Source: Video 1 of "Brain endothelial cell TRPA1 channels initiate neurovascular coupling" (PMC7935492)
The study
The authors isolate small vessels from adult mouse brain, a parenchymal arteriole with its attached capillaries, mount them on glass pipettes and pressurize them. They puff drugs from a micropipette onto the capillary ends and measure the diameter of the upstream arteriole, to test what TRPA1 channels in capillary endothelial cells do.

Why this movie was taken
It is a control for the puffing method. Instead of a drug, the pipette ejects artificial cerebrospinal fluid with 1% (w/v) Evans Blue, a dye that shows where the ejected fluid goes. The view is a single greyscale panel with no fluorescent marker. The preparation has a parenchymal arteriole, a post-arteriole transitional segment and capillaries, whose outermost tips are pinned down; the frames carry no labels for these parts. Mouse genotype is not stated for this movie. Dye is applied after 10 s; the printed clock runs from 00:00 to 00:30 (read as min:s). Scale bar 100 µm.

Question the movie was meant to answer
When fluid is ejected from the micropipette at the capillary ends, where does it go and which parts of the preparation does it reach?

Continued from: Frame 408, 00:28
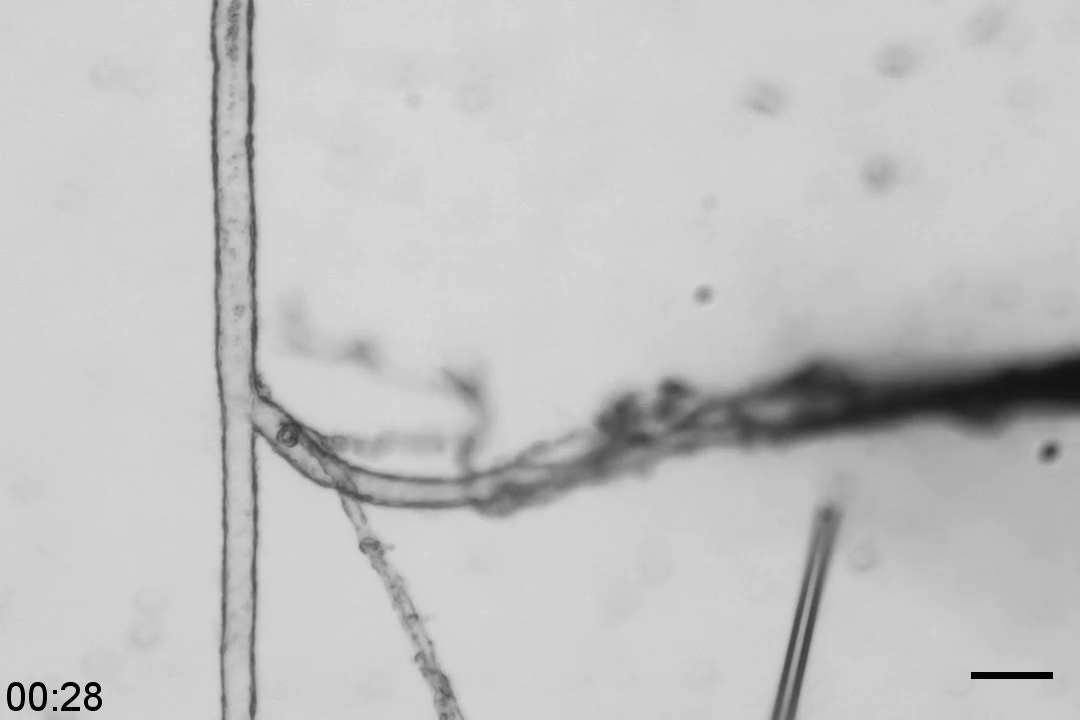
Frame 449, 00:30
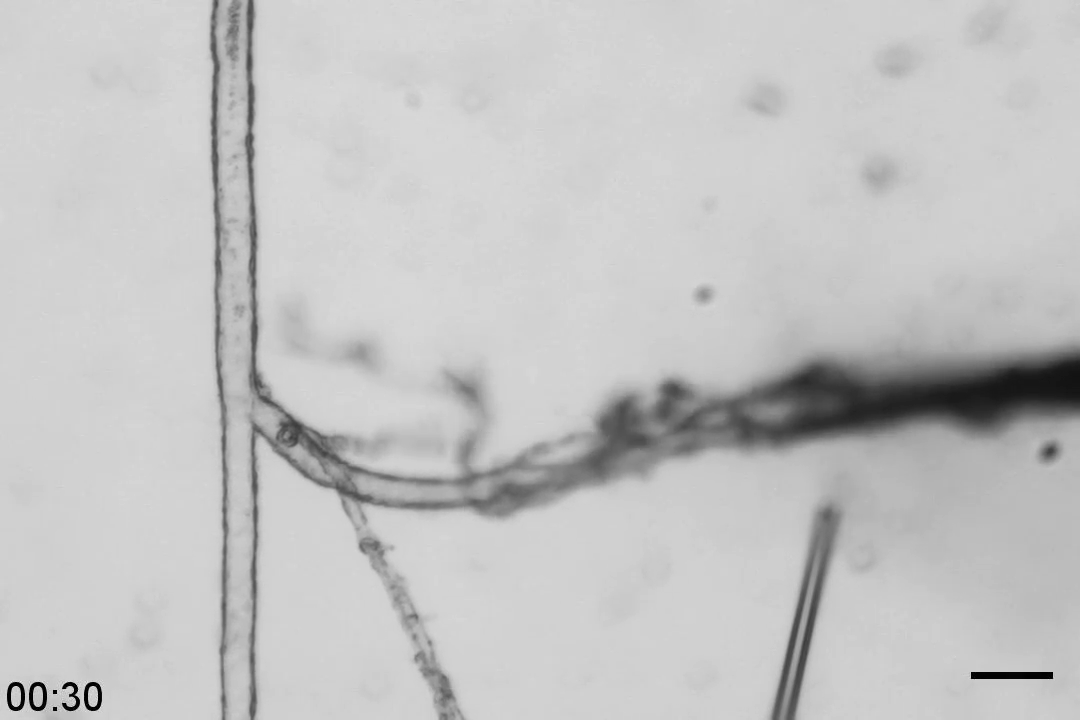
The preparation is approaching its state before the puff, but washout is not complete. Over these last three seconds or so, the faint Evans Blue shading on both sides of the distal capillaries fades a little further, by about a fifth to a third, and still absorbs roughly 15 to 20% as much light as at its peak. The final traces probably clear slowly from fluid near these surfaces, with a small possible supply from the persistent haze at the pipette tip. The loose strand and capillary tangle still sway and drift in and out of focus with the bath.

The arteriole holds its diameter about 20 seconds after ejection began, with no visible response to vehicle, dye or flow. Across the movie, the ejected fluid reached the outermost capillary region and was swept away from the arteriole; visible dye stayed at least about 440 µm from it and never appeared along the transitional segment. A drug puffed this way would therefore probably act first on distal capillaries, and an arteriolar response would favour a relayed signal. Dye too dilute to see cannot be excluded, which matters for a potent drug.

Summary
This preparation isolates the route by which capillaries could signal to their feeding arteriole. In similar preparations, stimulated capillaries send a signal upstream that relaxes arteriolar smooth muscle (PMC8414797); here dyed vehicle tests where a puff goes. From 00:00 to 00:10 the arteriole held a steady diameter, the capillaries swayed passively several times a second, and only a faint haze and trail, probably leakage, left the pipette tip. At 00:10 Evans Blue reached the lower edge of the outermost capillary ends within half a second, too fast for diffusion, and the bath swept it away from the arteriole. The plume pulsed in the same rhythm as the swaying tissue (an apparent four times a second), so bath flow probably fluctuates. From about 00:11 a dilute cloud also spread on both sides of the distal capillaries, and from 00:14 to 00:18 it lengthened and broadened on their far side. Supply ended just after 00:20, about two seconds after the caption vanished. Washout then slowed, leaving roughly 15 to 20% of peak absorbance at 00:30. The arteriole's diameter stayed within about half a micrometre. Its myogenic tone, and therefore its capacity to dilate, was not tested.

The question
The fluid goes to the outermost capillaries, passes around them, and is carried outward, away from the arteriole. The movie answers this clearly for visible dye and only partly for trace exposure. The dense stream at 00:10 stays at the distal ends, but from about 00:11 to 00:20 a dilute cloud also covers more of the tangle, ending about 480 µm from the arteriole on the near side and 440 to 450 µm on the far side, roughly 200 to 250 µm nearer than the pipette tip. That is still well short of where the transitional segment breaks up into capillaries, and no dye is visible beside that segment. At 00:30 the remaining dye has not spread back. Contact with individual endothelial cells is hidden, and dye too dilute to see, or a more potent drug, could reach farther.

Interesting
1. Exposure outlasts ejection. After 00:20 the near-side dye falls quickly for about two seconds and the far-side dye over about three to five, then both leave a slow residue, probably in slowly exchanged fluid, so a drug could act longer than its puff. I am fairly confident about the dye, less so about drugs, because Evans Blue may bind tissue. Puff a small fluorescent tracer and measure its decay at the capillary surface.

2. The arteriole stays steady while pulsing flow bends the capillaries. In the paper's companion movie of the TRPA1 agonist AITC on capillary ends, an arteriole widened by about a third within ten seconds, so a response of that size and speed would have been seen here. Either this disturbance is too weak to trigger a relayed signal, or this vessel lacks tone to lose. Confidence is low. Confirm tone and a dilator response in the same vessel, then vary flow while imaging endothelial calcium.

3. The arteriole is narrower on one side of the branch, about 37 against 44 µm, and stays so from 00:00 to 00:30. This could be anatomical taper after giving off a branch or a regional difference in muscle tone; taper seems likelier. Confidence is high for the difference, low for its cause. Remeasure both sides in calcium-free solution with a vasodilator: a tone difference should disappear.

